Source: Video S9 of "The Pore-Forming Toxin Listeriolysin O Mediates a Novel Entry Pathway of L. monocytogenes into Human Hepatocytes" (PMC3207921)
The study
The authors work with HepG2 cells, a human hepatocyte line, and ask how listeriolysin O (LLO), a secreted toxin that can form pores in cholesterol-containing membranes, acts on host cells, using bacteria, toxin-coated beads and purified toxin.

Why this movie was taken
It is one of a set of live films of cells given purified LLO, alone or with a drug. Here HepG2 cells receive 1.2 nM LLO in the presence of 250 µM genistein, a tyrosine kinase inhibitor; the methods give a 60 min genistein pre-incubation for the bead assays. Single-panel phase contrast, no fluorescent marker, 100X objective, 37°C. The general methods state one image every 10 s for 40 min, with LLO added 10 min after recording starts; the file has 115 frames, so the interval between its frames is uncertain. No clock or scale bar is visible in the first and last frames.

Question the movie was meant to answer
How do the surface and edges of the cells behave before and after LLO is added when tyrosine kinases are inhibited?

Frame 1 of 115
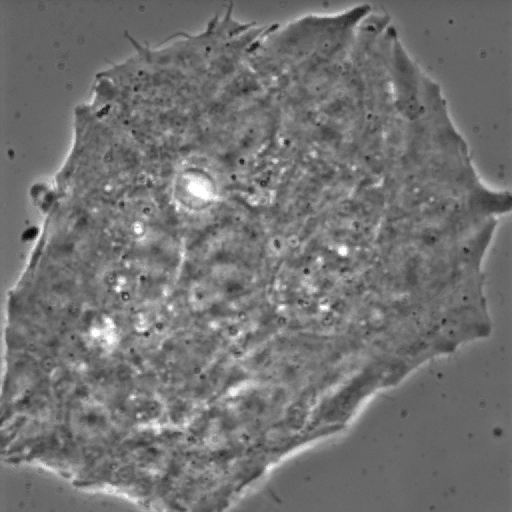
HepG2 hepatocytes grow as a cohesive epithelial island, with actin and cell-cell junctions holding neighbours together and adhesions tying the outer cells to the glass. This flat island probably contains several cells, although their borders are hard to trace in phase contrast. Its free margin runs in smooth, inward-curving arcs between pointed corners, the shape expected when contractile actin pulls between fixed adhesions. Thin spikes at the upper margin could be filopodia or retraction fibres, and no broad ruffling lamellipodium stands out. The cytoplasm is full of small granules, probably lipid droplets, endosomes and mitochondria. The round, very bright compartment could be a vacuole or a bile canaliculus-like lumen between cells.

LLO binds membrane cholesterol and assembles into pores. In other cells such pores let calcium in and potassium out, triggering membrane repair and actin remodelling. Genistein broadly inhibits tyrosine kinases, so the test is whether the cell surface and edges respond to the toxin without that signalling.

By the stated protocol, this frame precedes LLO and serves as the genistein baseline. The cells look spread, attached and intact, with no widespread blebbing or swelling; only a small rounded protrusion, perhaps a bleb or attached debris, sits at one edge. One frame cannot show whether the edges are moving.

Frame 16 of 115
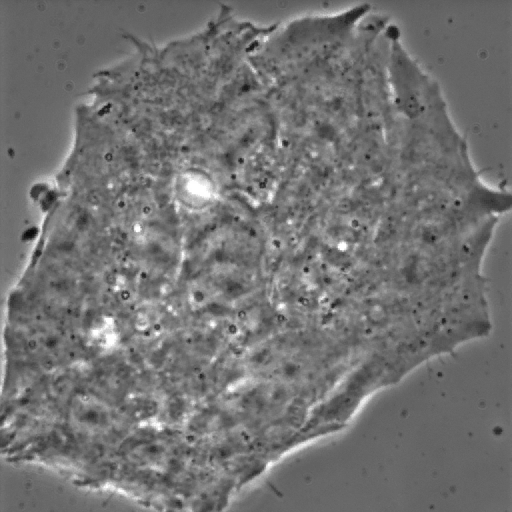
The genistein-treated hepatocytes hold their shape and adhesions while remodelling only small stretches of edge. The concave arcs and anchored corners keep almost the same outline, so contractile tension and adhesion appear balanced, with no general spreading or retraction. Along the upper margin, the spikes bend and change shape, and membrane fills in between some of them. This favours active filopodia or tiny ruffles, probably driven by local actin turnover, over purely passive retraction fibres. Tyrosine kinase inhibition has therefore not frozen the edge, although without an untreated control this movie cannot show whether it has slowed it.

One pointed upper corner now carries a rounder, larger knob, perhaps a small bleb or a retracting tip. The bright compartment persists, and the cytoplasmic granules look sharper mainly because focus shifted early, so they do not indicate new vesicles. If the stated timing applies, this is still before LLO, making such limited edge motion the baseline against which to judge the toxin.

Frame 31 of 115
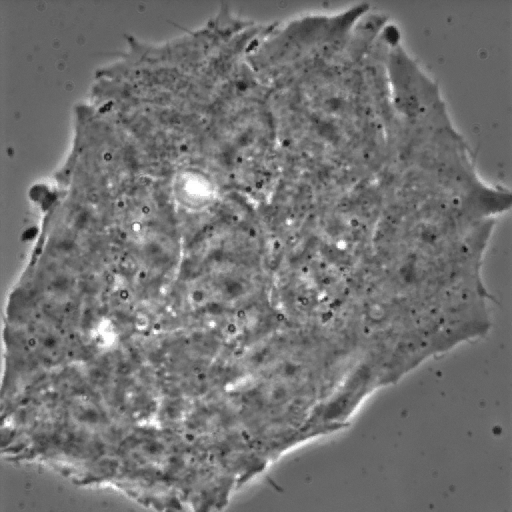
The hepatocytes keep remodelling fine projections while the island as a whole stays anchored. Along the upper margin a long branching spike shortens to a stubby tip, and a thin, straight one now extends nearby. On the opposite side, a slender projection appears on a previously bare concave stretch, while short hairs near the neighbouring corner shrink or fold. Such coming and going at separate sites fits filopodia that grow by actin polymerisation and then retract, so this turnover persists with tyrosine kinases inhibited. The arcs between adhesions barely move, and no broad lamellipodium forms.

Inside, many granules hold their places while a few clusters rearrange, probably through local organelle transport, and the bright compartment persists. The cells show no swelling, widespread blebbing or loss of cytoplasmic detail that would suggest severe membrane damage. Companion LLO films of this set carry their toxin mark from frame 31, which with the stated 10 min of baseline implies about 20 s per frame. Here the recording is still undisturbed, so these roughly ten minutes are the genistein baseline.

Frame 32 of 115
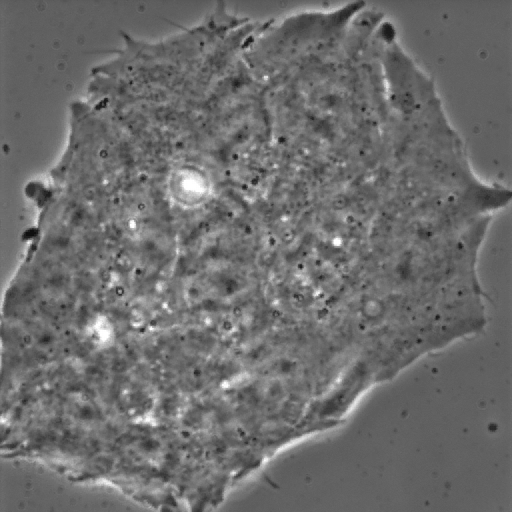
The hepatocytes probably meet the toxin in this step, and they show no immediate response. Cells, edge-attached bodies and loose debris on the glass all jump together by the same small amount, the empty medium dims by about 5% and stays dimmer, and focus slips. Liquid entering the dish would do all three. Companion LLO films show a similar dimming jolt at frames 30–31, where their toxin mark appears, so this is very probably the LLO addition, at about 10 min.

The island's arcs, pointed anchors and junction-like lines keep their relative positions, so contractile tension and adhesion still appear balanced. The slight focus change probably explains why a fine spike looks crisper and the rim of the bright compartment looks different, so I would not call these new filopodia or vesicle changes. Pores may be starting to form, but nothing here reports them, and there is no swelling, blebbing or edge retraction.

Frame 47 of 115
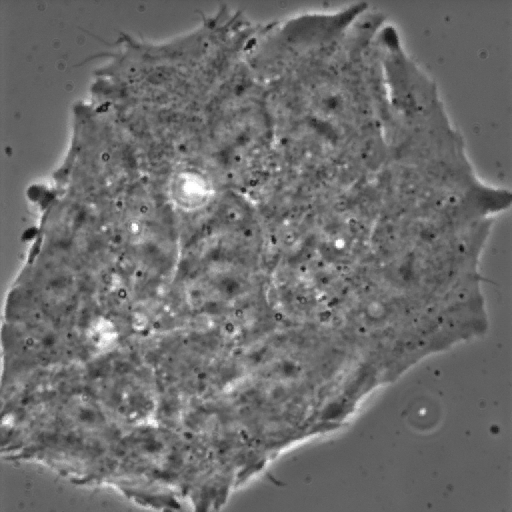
The hepatocytes keep remodelling their fine projections while the island stays spread and anchored. At the upper corner, straight spikes give way to longer, curved, whip-like ones, and further along the same margin a tuft of several thin processes fans out. The slender projection on the opposite edge swings outward. Lengthening and multiplying spikes fit actin-driven filopodia, though membrane thinning out between them could leave retraction fibres that look similar. Broad ruffles still do not form, and the concave arcs hold.

Inside, some curved, junction-like lines stand out more, and the bright compartment gains a small sideways extension. Slight rounding of neighbouring cells or widening of spaces between them could do this, but focus wandered for some frames after the addition, so I hold this loosely.

If the jolt marked LLO, toxin has been present for about five minutes. In the companion film with the same dose but no genistein, rounded sheets of membrane already push out from the edge within about three minutes of addition; these cells make none. Spike turnover preceded the toxin, so its modest increase cannot be assigned to LLO.

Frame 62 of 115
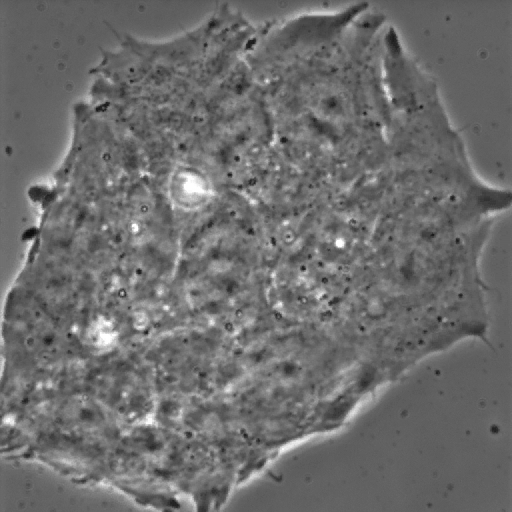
The hepatocytes pull in their long, whip-like projections and fill part of the upper margin with membrane. At the upper corner, curved processes give way to short, straight points joined by thin scalloped membrane, and the neighbouring tuft also shortens as its base broadens. This fits filopodia retracting while small, actin-driven protrusions advance between them; the earlier increase in spikes was therefore temporary.

On the opposite side, one anchored corner becomes denser and more sharply drawn, trailing a fine spike. Local contraction gathering the cell edge, with a retraction fibre left behind, is the likeliest cause. The knob near the upper corner narrows to a point, which argues against a growing bleb. The large arcs hold, and no broad ruffling develops.

The bright compartments persist, with small changes I cannot separate from focus. With LLO probably present for about ten minutes, the cells show no visible swelling or widespread blebbing, and the island covers the same area as before.

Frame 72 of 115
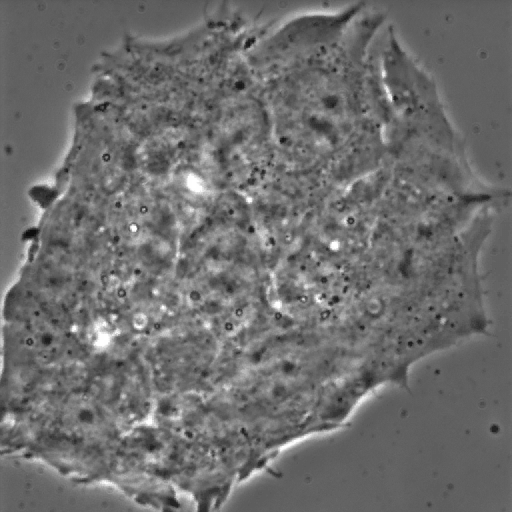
The hepatocytes now pull in parts of their edge and reorganise internally, the clearest shift so far. Over the last few frames, about a minute, one broad anchored process narrows to a thin, dense strand. The cytoplasm beside it withdraws, leaving a pale, thin border between the denser cell body and the old outline. This fits actomyosin contraction drawing the cell body back while the tip stays stuck, leaving a retraction fibre. Along the neighbouring margin a new pointed corner forms, with a fine spike, probably where membrane retreats around a persisting adhesion. No broad ruffles form.

In the same few frames the ringed bright compartment loses its rim and its bright core shrinks by about a fifth. Focus shifted a little earlier, but the rim survived that shift, so a real change is likelier. If it is a canaliculus-like lumen, it may have contracted or emptied; a vacuole could have collapsed or fused. The near-coincidence with edge retraction suggests a wider rise in tension, though that is a guess. Junction-like lines brighten, perhaps from local rounding.

LLO has probably been present for about 13 minutes. A toxin response is plausible but unproven, and I see no gross swelling or widespread blebbing.

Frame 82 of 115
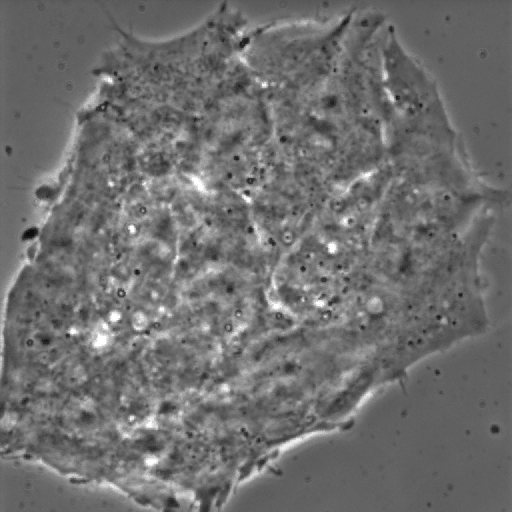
The hepatocytes lose more of their dense margin, now on the upper edge. A broad, flat, dark border there ruckles for a few frames and then collapses within a single step, about 20 s, leaving a pale rim with the denser cytoplasm set back behind it. So sudden a loss fits an adherent sheet letting go under contractile tension. The margin on the neighbouring side starts to thin in the same way near the end. The right-hand strand turns paler but its process does not broaden again, so that retraction lasts.

At the upper-left corner the small spikes give way to one long, thin process that lengthens outward while the edge beside it stays still, as a filopodium would. A rounded, bleb-like bulge nearby persists at first, then collapses.

Junction-like lines brighten at several sites, and the bright compartment narrows into a streak aligned with them. This favours an intercellular, canaliculus-like lumen over a vacuole, perhaps reshaped by cell tension. Two or three round vesicles brighten, possibly by swelling, but focus also contributes.

LLO has probably been present for about 17 minutes. Toxin may contribute, yet there is still no broad ruffling, widespread blebbing or gross swelling.

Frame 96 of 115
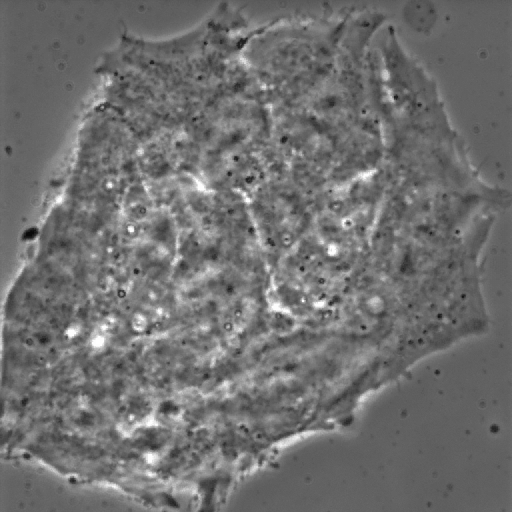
The hepatocytes keep thinning their free margin while the island stays spread. Along the left side the dense edge gives way to a pale, fringed veil, with the granular cytoplasm set back behind it, and the upper edge that collapsed earlier now bears fine radial spikes. This fits cell body withdrawing from a thin, still attached border and leaving retraction fibres, though small actin-driven scallops could look alike. The lower margin also begins to draw inward. No broad ruffle develops.

The thin process at the upper-left corner swings upright, sways, splits into finer ones, curls and shortens to a small point. Its free tip shows that it is a filopodium and not a fibre stuck to the glass.

One rounded body on the left margin shrinks steadily, mostly late, and nearly disappears as the veil forms around it. It may be a protrusion being reabsorbed, although detachment is possible; its dense neighbour persists.

A beaded, junction-like line emerges in the upper part of the island, and the central one becomes straighter and more continuous. Local tension or slight opening of contacts could cause this.

A granular disc drifts in and settles outside the island; I did not see these cells shed it. LLO has probably been present for about 21 minutes, still without gross swelling or widespread blebbing.

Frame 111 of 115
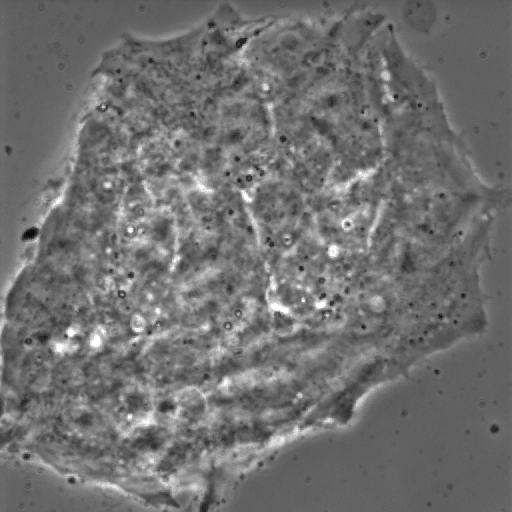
The hepatocytes now withdraw along the lower margin while the island stays anchored. The dark, granular cytoplasm moves inward and leaves a widening pale band, whose outer limit carries small dark beads and short spikes. One corner becomes darker and more sharply pointed as the edge beside it bows inward, and a neighbouring broad process narrows to a thin, dense strand. This fits actomyosin drawing the cell body back around persisting adhesions, with retraction fibres left behind. These lie away from the process that narrowed on the right side and the upper edge that collapsed, so retraction has reached one stretch of margin after another.

The upper margin loses much of its fine spiking and smooths. A few hair-like projections come and go on another edge, so actin turnover continues without broad ruffles.

Inside, a third bright body gradually joins the pair near one edge, and a thin-rimmed round outline emerges while a nearby bright, branched patch fades. Vacuole swelling or fusion is possible, but structures moving into focus could look similar.

LLO has probably been present for about 26 minutes. The cells show no gross swelling, widespread blebbing or detachment.

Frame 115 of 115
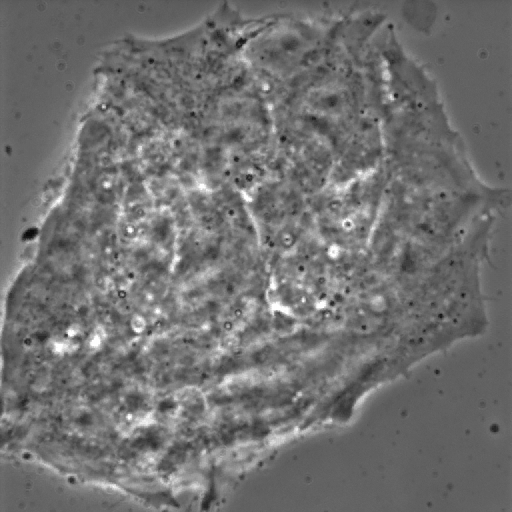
The hepatocytes end the movie still attached and intact, remodelling only fine stretches of edge. At the top of the island a blunt point narrows to a thin spike, and fine, thin processes fan out from the previously smoother upper-left corner within about a minute, as new filopodia would, though membrane withdrawing could leave similar fibres. On the side margin, hair-like projections lengthen or become clearer, which favours continued actin turnover. The dense lower corner and strand stay contracted, while the junction-like lines, clustered bright bodies and thin-rimmed outline persist, so the vesicles are not visibly swelling over this short interval.

LLO has probably been present for about 28 minutes, yet I see no broad ruffling, widespread blebbing or lysis, and the island covers about 1% less area than before toxin. In the companion film with the same dose and no genistein, the free edge throws out broad, folding sheets and the covered area grows by about 5%. The contrast fits a need for tyrosine kinase signalling in the protrusive response, and in HeLa cells LLO pores activate the tyrosine kinase Src (PMC12959841). These are single films, though, genistein also has other targets, and this movie does not confirm that pores formed.

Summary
HepG2 hepatocytes form a cohesive island whose junctions hold neighbours together, while contractile actin probably pulls the free margin into arcs between fixed adhesions. LLO can form pores in cholesterol-rich membrane, and in other cells the resulting ion fluxes can trigger repair and actin remodelling. Here genistein broadly inhibits tyrosine kinases. At frame 32 the field jumps, dims by about 5% and loses focus, as companion films do where LLO is marked, so toxin very probably enters then; with 10 min of baseline this gives about 20 s per frame. Before it, and for about 12 minutes after (to about frame 68), the cells lengthened and withdrew fine projections but kept their arcs and a ringed bright compartment. From about frame 69 the dense margin withdrew stretch by stretch: a right-hand process (69–72), an upper border in one step (75–76), the left side (from about 79) and the lower side (85–115). Pale, fringed borders were left behind. The compartment shrank to a streak and junction-like lines brightened. The island remained attached, without gross swelling, widespread blebbing or visible lysis.

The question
Largely answered for edge behaviour. With genistein present, the hepatocytes turn over fine projections before LLO (frames 1–31) and continue afterwards. They never build broad, sustained ruffles; instead the margin thins and draws in locally, and covered area falls by about 1%. The companion films without genistein differ: at the same 1.2 nM, broad sheets of membrane push out within about three minutes and covered area grows by about 5%; at 0.5 nM it grows by about 10%. With cytochalasin D, which blocks actin assembly, the cells given 0.5 nM also fail to spread. So the movie fits a protrusive response to LLO that needs tyrosine kinases as well as actin. It is one field per condition, there is no genistein-alone film to show whether the late withdrawal needs toxin, and nothing here confirms that pores formed.

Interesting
The ringed compartment loses its rim and its core shrinks at frames 70–73, in about a minute, as the right-hand process retracts; by 82–96 it is a streak aligned with junction-like lines. It may be a canaliculus-like lumen that contracted or emptied; a collapsing vacuole could look similar. Focus shifted earlier, at frame 68, and the rim survived it. In the 1.2 nM film without genistein a large bright compartment persists. Confidence is good that it changed, low on identity. Canalicular markers such as MRP2, with z-stacks and vehicle controls, would test this.

Junction-like lines become brighter and more continuous by frame 96 and persist to 115. Cells may be rounding or parting slightly, perhaps from tension or toxin. Confidence is moderate, because focus may contribute. Live E-cadherin and membrane markers with a myosin inhibitor would test it.

The margin retracts in a sequence of separate sites, with one upper border lost within about 20 s. This suggests rising contractility or weakening adhesion, which pore-driven calcium or prolonged genistein could each cause. Confidence is good that it happened, low on cause. Calcium, myosin and paxillin reporters, with genistein alone and with LLO, could separate these.

